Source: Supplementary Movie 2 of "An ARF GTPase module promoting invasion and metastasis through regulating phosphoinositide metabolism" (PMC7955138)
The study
The authors grow human prostate cancer cells in 3D extracellular matrix gel and use automated live imaging to measure growth and invasion separately. They test the role of IQSEC1, an exchange factor that activates ARF GTPases.

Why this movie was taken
It follows the development of a multicellular structure (acinus) from PC3 cells, a line derived from a bone metastasis, stably expressing an shRNA against IQSEC1 (KD4). The companion Movie 1 shows cells with a control (Scrambled) shRNA. Single cells were plated on a layer of growth factor-reduced Matrigel in medium with 2% Matrigel, left for 4 h, then imaged on an IncuCyte ZOOM with a 10x objective. The view appears to be a single small cropped field in greyscale phase contrast, with no fluorescent marker visible. By the methods, images were taken every hour for 4 days, which fits the 96 frames; no clock or scale bar is visible in the frames examined. The movie was identified from file order, as the frames examined carry no label.

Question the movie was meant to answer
How do the size and outline of the structures formed by IQSEC1-depleted cells change over several days in 3D culture?

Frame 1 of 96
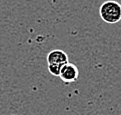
PC3 cells, from a bone metastasis of prostate cancer, are settling on a laminin- and collagen IV-rich Matrigel bed. In this kind of culture, a cell or small group grips the matrix through integrins and divides into a multicellular acinus; invasive PC3 acini also push actin-driven protrusions into the gel. From other work, IQSEC1 loads GTP onto ARFs, notably ARF5 and ARF6, which control endocytosis and recycling of integrins and growth factor receptors, and local phosphoinositide and actin signalling. Depleting it asks whether cells can still proliferate, and whether they can still break a smooth outline to invade.

About four hours after plating, the cells are still rounded, with smooth edges and no visible protrusions, so neither spreading nor invasion has begun. The central structure is already a cluster of at least two, probably three, cells pressed together along flattened contacts. They could have met during settling, been plated as an incompletely separated clump, or include recent daughters; one frame cannot tell. Its later growth therefore may not be purely clonal. A solitary round cell lies well apart and could later join. Roundness here cannot be credited to IQSEC1 loss, since freshly plated control cells would probably also be round.

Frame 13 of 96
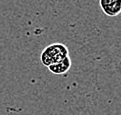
IQSEC1-depleted cells are dividing and compacting into one adhesive cluster. The bright-rimmed round cell on its flank was probably already in mitosis at the start, rather than merely unspread as my first note implied. Two hours later, two smaller round cells of matching size occupy its place. By four hours both have flattened back against their neighbours, probably as mitotic cortical tension relaxed and cell–cell adhesion spread the contacts.

The solitary neighbour also appears to divide, splitting into a pair around six hours and re-compacting by eight. It sits partly out of view, so this is likely rather than certain, but it seems to be founding its own acinus. Knockdown therefore does not block cytokinesis.

Over the remaining hours the seams between cells keep changing orientation, so the cells slide or turn around one another; hourly imaging cannot show coherent rotation. The cluster's projected area barely changes, and no protrusion enters the matrix: the cells are motile within the group but not invading. Without the control, that cannot yet be attributed to IQSEC1 loss.

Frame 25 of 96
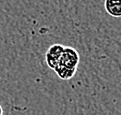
The IQSEC1-depleted cells keep remodelling their shared contacts, so the cluster is mechanically active without yet invading. A bilobed group rounds into a smooth oval by about eight hours into this interval. Two hours later it is stretched and bent, with a broad rounded lobe beside a narrower, banded arm. By the end it has drawn back into a compact three-lobed mass.

The arm looks like whole cells sliding or overlapping rather than a thin actin-rich protrusion, and its retraction argues against sustained invasion. Cell–cell adhesion and actomyosin tension probably pull the group back together; a tilt or roll of the cluster in the soft matrix could also explain the brief change in profile.

Projected area is modestly larger, consistent with slow growth or some spreading, but no division is clear. The group shows little net travel relative to nearby matrix landmarks. The neighbour shows a clear seam between two cells midway, supporting its earlier division, and stays smooth and round.

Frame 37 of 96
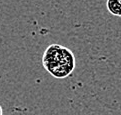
A cell in the IQSEC1-depleted acinus probably divides at the edge of the group, and cohesion then pulls the outlying cell back. By four hours into this interval the cells bulge apart into three lobes, one of them large and rounded. An hour later that flank carries two smaller round cells side by side, one with the thick bright rim that rounded cells show, much like the pair formed at the start of the recording. At six hours one of them sits well outside the group on a narrow neck while its likely sister lies pressed against the mass. Two cells separating could look similar, since lineage cannot be followed through the overlap.

The outlying cell is drawn back over the next three hours, and by twelve the acinus is nearly round with its seams hidden. Adhesion and cortical actomyosin probably minimise the exposed surface, as a tissue-like surface tension would. From other work, PC3 cells join through N-cadherin but lack α-catenin (PMC3554680), so their contacts may couple loosely to actin, which would let cells slide without parting.

The displaced lobe is blunt and cell-sized, unlike an actin-rich invasive protrusion. Projected area rises by about a sixth while the lobes stick out, then returns to its starting value, so compaction into depth could hide the added cell. The neighbour alternates similarly between a seamed pair and a smooth outline.

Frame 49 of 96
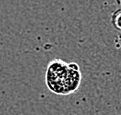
Cells in the IQSEC1-depleted acinus first complete their compaction, then push outward again without invading. Over four hours the group becomes almost perfectly round with no visible seams, as expected if cell–cell adhesion and cortical tension dominate. A notch then opens on one flank, and by eight hours a broad, cell-scale lobe stands out across a cleft; two hours later it is largely drawn in. This repeats the earlier cycle, so cohesion probably restrains motile cells rather than freezing them.

By the end a small, smooth bud sits in the cleft, about a quarter to a third of the acinus's width, while the opposite shoulder turns ragged. The bud could be a large bleb, a small or partly hidden cell, or a cell being extruded; its round, blunt form argues against a matrix-penetrating protrusion. Projected area is about a fifth larger, suggesting slow growth, and matrix landmarks shift with the acinus, so it has not migrated.

The neighbour is probably dying. Small round bodies appear beside it within the first hour, and from about the fifth its bright refractile rim gives way to a dark ring around a granular interior. Shed fragments and lost refractility suit a cell group losing membrane integrity, although a move out of focus could change the rim alone.

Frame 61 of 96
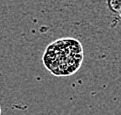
Cells at the surface of the IQSEC1-depleted acinus move over their neighbours and are then reabsorbed into the group, which stays cohesive rather than invasive. Within an hour a second bud stands on the opposite shoulder, where the margin had turned ragged, while the first bud is still visible as a broader lobe; they are two separate events. The new one is dark, round and bright-rimmed, close in size to the daughter cells seen at the start. It shrinks over the next two hours and is gone by four with no free body left beside the acinus, so a large bleb retracting or a rounded cell being drawn back in is likelier than extrusion.

A blunt lobe on the other flank becomes a cell-sized crescent hugging the mass by six hours. At seven its free end tapers to a short point, which is lost an hour later as the crescent flattens into a cap; by nine or ten it has merged. This suggests a cell spreading along adhesive contacts, with one brief, unsustained test of the matrix.

The final acinus is smooth, seamless and roughly a fifth larger in projected area, supporting growth, though flattening could contribute and no division is clear. The neighbour keeps its dark rim, granular texture and adjacent fragments without visible seams or regrowth, which supports death or arrest rather than recovery.

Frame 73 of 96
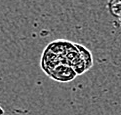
The IQSEC1-depleted acinus keeps growing while its surface cells repeatedly leave and rejoin the shared outline. After four hours as a smooth oval, one flank bulges into a blunt lobe, which thins to a blister and is reabsorbed by eight hours. A thin crescent then wraps the same flank, and at eleven hours the round outline breaks: one lobe is pinched off by a cleft, another bulges from the adjoining shoulder, and the far end draws out into a blunt corner. An hour later that corner is gone and only a broad cap remains, separated by clear seams. Several surface cells are therefore pushing out at once, the most angular shape so far. Adhesion probably lets cells spread over one another, while local loosening or cortical contraction reopens the clefts.

At eight hours a fine process extends tangentially from the opposite shoulder, and it is gone within an hour. It could be a brief actin-based protrusion, a trailing retraction fibre or strained matrix; so short a life argues against established invasion.

Projected area ends roughly a third larger. Part of this is the spreading cap, but the compact round shape at nine hours is already about a sixth larger, supporting real growth, though no division is resolved.

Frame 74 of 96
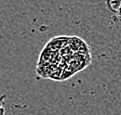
The IQSEC1-depleted acinus closes its open cleft within a single hour, so cells can re-establish a shared outline faster than my earlier notes could show. The cap's clear boundary is lost and the notch becomes a nearly straight edge, probably because neighbouring cells pull their contacts together through adhesion and cortical contraction, or slide across the gap.

Meanwhile, the opposite lower flank pushes out as a broad, blunt bulge, advancing toward nearby matrix specks even after allowing for a shift of the whole field. This looks like part of a cell moving or spreading at the surface, and no thin protrusion leads it into the gel. Projected area is similar or slightly larger, which rearrangement alone could explain.

The interior is now finely mottled with few continuous seams, consistent with flatter or overlapping cells, although a small focus change could do the same. Fading seams therefore do not prove that the contacts have tightened.

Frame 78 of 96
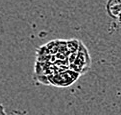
Surface cells of the IQSEC1-depleted acinus keep changing their contacts hourly, and some now spread into thin margins. Within an hour a bright seam sets off a cap with a ragged outer edge on one flank; by two hours that seam has gone. This qualifies my last note: the smooth outline was only a passing state, and the cap cell probably stayed distinct beneath overlapping neighbours.

The same flank then carries a faint, flat fringe outside the refractile edge, persisting in changing form to the end. It is probably a lamella-like, actin-driven sheet spreading over matrix or neighbouring cells, although a cell out of focus could look similar. At four hours seams again outline several cells, including a broad lens-shaped one at the lower edge, and a few short spikes stand out from the opposite flank. These could be filopodia or retraction fibres; appearing in only one frame, they do not establish invasion. Projected area is roughly a tenth larger, which the thin margins could supply, and no division is resolved.

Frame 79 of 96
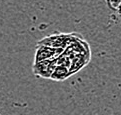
Cells of the IQSEC1-depleted acinus exchange neighbours and reset their shared contacts within an hour while holding one continuous outline. A long oblique seam now crosses most of the group, where the previous frame showed a patchwork of shorter boundaries. The lens-shaped cell at the lower edge is replaced by a compact cell about half as wide, wedged between two seams. Neighbours probably slid over or beside it as it contracted, although a different cell may now be uppermost.

After allowing for a shift of the whole field, the notch beneath the flat fringe has filled into a nearly straight edge, and the opposite lower flank has spread outward to a nearby speck. The fringe survives as a narrow rim with a sharper outer edge, consistent with a thin spreading cell margin. The short spikes are largely gone, favouring transient filopodia or retraction fibres over invasion. Area is at most slightly larger, which spreading alone could explain.

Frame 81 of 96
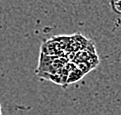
The IQSEC1-depleted acinus switches within two hours from a smooth, tensioned shape to an angular, spread one. In the first hour the flat fringe disappears into a continuous edge, and a broad rounded cell bulges at the lower surface, sharply set off from a thin, flat margin reaching toward a matrix speck. An hour later that dome is gone and shorter seams radiate from a central junction. The cell probably flattened or slid beneath neighbours; division could also subdivide the area, but no rounded daughter pair shows it.

After allowing for a field shift, the flank that lost the fringe has advanced to a blunt corner near another speck, while the outline straightens between corners. Surface cells probably spread and grip matrix at these points while contractile cortex pulls the edges taut between them. The corners remain broad, without thin processes entering the gel, so this supports spreading rather than established invasion. Area is slightly larger, which flattening could explain.

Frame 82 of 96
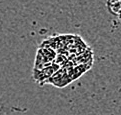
Cells of the IQSEC1-depleted acinus have filled the flat margin they laid down earlier, and have reset their seams again within the hour. Near the matrix specks at the lower corner, a thin, featureless sheet is now a thick, textured cell body holding much the same position. A leading sheet probably gripped matrix and its cell body, or a neighbour, flowed in behind, supporting the earlier lamella reading; contraction of the sheet in place would also thicken it.

The radial seams and central junction give way to a branched seam cutting off this side group, with one long arm reaching the edge at a small notch. Beyond it lies a broad cell or pair along the straightened lower flank, probably held taut by cortical tension.

After allowing for the field shift, the opposite corner has drawn back into a blunter curve, so its hold was brief. Projected area is essentially unchanged, with no clear division or invasive process: this is redistribution rather than growth.

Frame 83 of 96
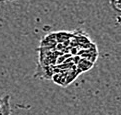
The IQSEC1-depleted acinus pulls in the side group that had just filled the lower margin, so that foothold, which I read as a lamella being populated, lasted only an hour or two. After allowing for the field shift, the thick body at that corner has drawn back by roughly a tenth of the acinus's width. It leaves faint wisps near the matrix specks, probably retraction fibres still stuck to matrix as actomyosin contracts behind them.

The withdrawal exposes a rounded lobe at the lower tip, and the formerly straight flank beside it becomes slightly concave. The opposite upper flank meanwhile rounds outward with a faint fringe, so cells spread on one side while retracting on the other. Long seams now converge near the centre, consistent with another neighbour exchange.

A short, fine spike crosses the side margin; it needs to persist to suggest invasion. Area is little changed. A textured margin from another cell or group also enters the field's edge, beyond what the shift explains.

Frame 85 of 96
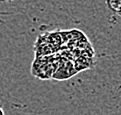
The IQSEC1-depleted acinus regains the lower corner it had just given up, so my last note was wrong to treat that foothold as finished. After allowing for the field shift, a textured cell margin begins refilling the area of the faint wisps within an hour, and by two hours it forms a broad, blunt corner there. This supports reading the wisps as retraction fibres: they probably kept integrin-anchored membrane on the matrix, giving a cell a ready track for respreading.

The neighbouring lower lobe does the reverse. It first flattens into a smooth wedge between two long seams, then draws up into a shallow dome, leaving a notch. Opposite, the upper fringe becomes a thin, ragged sheet and is then replaced by a thick, smooth-edged cell body, repeating the sequence of sheet first, cell body second.

Seams reset at each hour. The fine side spike does not persist, which argues against invasion. Projected area is similar, favouring redistribution over growth.

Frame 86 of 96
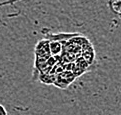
Cells of the IQSEC1-depleted acinus now contract together, pulling their thick bodies inward faster than their outermost membrane lets go of the matrix. After allowing for the field shift, a cell body leaves the upper margin, but a thin, flat sheet stays where its edge had been. So the "sheet first, cell body second" order in my last note also runs backwards. Both lower side corners withdraw too, one by roughly a tenth of the acinus's width, leaving a faint patch and, at the other, a fine streak. These are probably adherent lamella and retraction fibres, held by integrins while actomyosin shortens the cells behind them.

Only the lower tip advances, as a thin, blunt wedge that looks more like a spreading margin than an invasive process.

The long central seam gives way to many short boundaries around small, bright-rimmed polygons. These could be contracted cells, or the exposed tops of partly buried ones; no rounded daughter pair shows division. The thick part covers slightly less area, consistent with compaction.

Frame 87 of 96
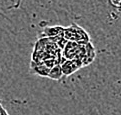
Cells of the IQSEC1-depleted acinus spread back over the footholds they left an hour ago, so the contraction in my last note was brief. After allowing for the field shift, the flat upper sheet has become thick, textured cell body along nearly the same outer edge. A cell margin also covers the site of the fine streak, forming a crescent that extends slightly beyond the previous side edge, and the opposite lower corner partly refills its faint patch. The retained lamella and retraction fibres probably kept integrin-based anchorage, letting cells re-enter without breaking new ground.

The lower tip does the reverse: its thin wedge withdraws to a faint wisp beside a small domed cell.

The bright-rimmed polygons give way to broader domains around a branched central seam, favouring temporary contraction or overlap over a burst of new daughters. Thick-cell area rises slightly, but respreading can explain that without growth. No process penetrates the gel.

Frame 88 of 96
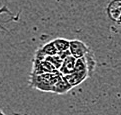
Cells at the side of the IQSEC1-depleted acinus draw in their thick bodies again while the thin margin stays stuck to the matrix. After allowing for the field shift, the crescent that reoccupied this side an hour ago has withdrawn behind a taut edge. It leaves a faint, ragged sheet reaching about as far as before, so the foothold outlasts another round of contraction, probably through integrin adhesions.

At the opposite lower corner, a row of short spikes lies mostly where the margin stood. These are probably retraction fibres, although their tips reach slightly farther, so filopodia are possible. Elsewhere cells fill the upper notch and the lower cleft, leaving a rounder, smoother outline. Many small, seam-bounded domains reappear inside, including a sharply outlined cell at the upper margin; many probably are separate cells periodically hidden by overlap, which would fit proliferation.

A thin, branched, pointed process now reaches in from the field's edge on the upper side, about a third of this acinus's width, having entered and changed shape over the last two to three hours. It probably belongs to another depleted cell or group out of view, though a loose strand is possible. If cellular, it is longer and finer than anything this acinus has made. Here, thick-cell area is similar or slightly smaller, and no process invades the gel.

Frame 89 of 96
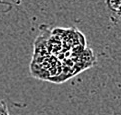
Surface cells of the IQSEC1-depleted acinus re-enter the side foothold they vacated an hour ago and contract away from another, so contraction and respreading are local rather than shared around the whole rim. After allowing for the field shift, a textured cell body refills most of the ragged side sheet, leaving only a faint rim beyond it. At the lower corner a smooth margin replaces the row of spikes and reaches about as far as their tips, which suits spreading along retained fibres or filopodia.

At the upper shoulder opposite, the thick body draws inward and leaves a broad, thin sheet near the old edge, probably still anchored by integrins. From other work, IQSEC1 activates ARF5 to take focal adhesions apart, and breast cancer cells depleted of it keep large, slow-turning adhesions (PMC7159923). Clinging margins fit that, although nothing here labels adhesions and normal cells also leave such sheets. The sharply outlined upper cell gives way to a narrow crescent, probably by sliding or being overlapped.

Inside, clear seams break into fine mottling, much of it too small to be whole cells; my last note's use of such domains as support for proliferation was therefore too strong. Overall area is little changed, and no process invades the gel.

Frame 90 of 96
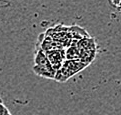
Cells of the IQSEC1-depleted acinus settle back into broad, clearly bounded territories, while footholds around the rim again change hands. After allowing for the field shift, the mottled interior is replaced by at least six roughly cell-sized domains meeting at branched seams. Fine texture remains inside each one, so last hour's mottling was probably organelles or overlapping cell surfaces, not small cells. Having more domains than the two or three cells at the start fits net proliferation, although no division is resolved.

On the upper shoulder, thick cell body re-covers part of the thin sheet. Just below it, the side body draws inward, leaving a flat margin with a small rounded bud, possibly a bleb or lamella fold. On the opposite side, the narrow crescent gives way to a broader, flatter cap and neighbouring cells fill the notch beneath it, probably by spreading along adhesive contacts. Overall area is similar. Only short, faint spikes fringe that side, with no process entering the gel.

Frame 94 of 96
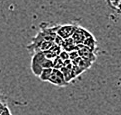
The IQSEC1-depleted acinus tests a new direction with a tapered protrusion but does not keep it. Within an hour, a thin triangular sheet reaches from the lower side flank to a fine tip, more pointed than the blunt corners seen before. An hour later the tip has withdrawn and the flank is blunt; a second, smaller point with short spikes forms nearby, then rounds off. Actin probably drives these margins outward, but no cell body follows the tip into the gel, so invasion is not established.

On the opposite side, thick cell bodies draw inward and leave a long, flat strip. By the next hour a smooth, poorly textured lobe covers its lower part, probably a spreading cell margin, though a large bleb is possible. A ragged sheet with one outward spike remains above it.

Seams rearrange hourly and finally outline many small domains. Some are probably partly buried cells, so they cannot provide a cell count. Area is more than a tenth larger, so the acinus is still enlarging; spreading could explain this.

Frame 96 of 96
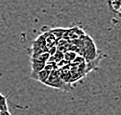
The IQSEC1-depleted acinus ends the recording as a cohesive mass still exchanging footholds at its rim. Within an hour, textured cell body fills the smooth side lobe and the margin above it, favouring a spreading cell edge over a large bleb. On the opposite side a smooth lobe advances slightly, then draws in, leaving a thin, wispy sheet near a matrix speck. The lower tip also retracts, leaving a faint patch at its old edge, and a fine strand trails from a lower corner. These are probably integrin-anchored lamella and retraction fibres behind contracting cortex, although the wisps could include filopodia.

Seams reset each hour, and overall area changes little in this interval. Across the recording the acinus enlarged more than fourfold in projected area, by growth and flattening together, and kept a mostly rounded outline; thin margins appeared late, but none became a lasting invasive process. The companion control acinus stays smooth for about 50 frames, then grows long pointed processes by frame 72, and by frame 96 elongated cells stream out along them. IQSEC1 loss here therefore goes with failure to sustain and follow protrusions, although one acinus of each kind cannot establish it.

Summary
IQSEC1-depleted PC3 cells form a cohesive acinus: adhesion and cortical contraction hold motile cells together, while matrix contacts let surface cells spread. About 4 h after plating, two or three rounded cells share flattened contacts. One divides, in all likelihood, within the first 4 h of imaging, and another probably about 29 h in, when a large lobe is replaced by a pair of small round cells. Over the first 60 h, lobes and crescents repeatedly emerge and are reabsorbed, ending in a smooth oval.

From about 71 h, the balance shifts toward spreading. Several surface cells push out at once, thin margins appear, the bright rim dims as edges thin, the outline is angular at 80 h, and thick cell bodies alternately retreat from and refill adherent sheets. Seams rearrange hourly, so cells slide over or exchange neighbours. Fine or pointed protrusions appear briefly (frames 56, 69 and 91), each withdrawn by the next frame.

Projected area is about 1.7 times the starting value at 60 h and about 4.3 times at 95 h (1.9 and 5.2 times if the bright rim is left out). Cell numbers probably rise, but flattening contributes, and later divisions are not resolved.

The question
The structure grows from a small lobed cluster (frame 1) to a smooth oval somewhat under twice its area (frame 61), then a much larger, flatter mass (frames 81–96). Area doubles between frames 61 and 82, and about three-quarters of the enlargement after frame 61 is present by frame 87; it rises by a further seventh or so by frame 96. Its outline is lobed, then rounded, then angular and ragged, ending broadly rounded with thin margins. No lasting invasive process forms.

The control acinus makes the contrast. It compacts within a few frames, stays smooth for about 50, bristles with short spikes by frame 56, sends out long pointed processes by frame 72, and by frame 96 elongated cells stream out of it. If both recordings are hourly and equally scaled, projected areas match at frame 49, but the control is nearly a third larger by frame 61. This fits IQSEC1 supporting both protrusion-led invasion and growth. With one central structure of each kind, neither necessarily clonal, and only projected views, it does not establish either.

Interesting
1. Both acini change from compact to spread, the control from about frame 56 and the depleted one from about frame 72, but the depleted cells make broad, contractile margins instead of long processes that cells follow. Depletion may therefore spare the start of protrusions and block their maturation. Related work attributes such a role in protrusion maturation to ARF6 acting with IQSEC1 in 3D PC3 cultures (PMC10505920). The contrast is clear for this pair; its generality is not. Another depleted group at the field edge has an angular, spiked margin by frame 96, and a thin, branched process, cellular or a loose strand, enters from out of view around frames 85–90 and is gone by 92. The upper neighbour is no guide, as it probably died after about frame 42. Test with many acini, 3D imaging, and IQSEC1 blots over time.

2. Retracting cells leave thin sheets that are often refilled within an hour (frames 82–90). Elsewhere, IQSEC1 loss flattens cells and leaves large, slowly disassembling focal adhesions rich in β1 integrin, and stops cells leaving spheroids (PMC7159923). Adhesions that fail to let go could explain the late flattening, the clinging margins and the lack of outward travel together. I am moderately confident of the reuse, less of the mechanism, since retraction fibres also occur in normal cells. Test with labelled paxillin, membrane and active β1-integrin, with integrin blockade.

3. Internal boundaries rearrange hourly while the group stays cohesive, so depletion may leave cell movement intact while outward invasion fails. PC3 cells join through N-cadherin without α-catenin (PMC3554680), which may make contacts easy to slide. Rearrangement is likely, but overlap and focus confuse it. Test with mosaic nuclear labels and faster 3D imaging, beside controls and IQSEC1 rescue.

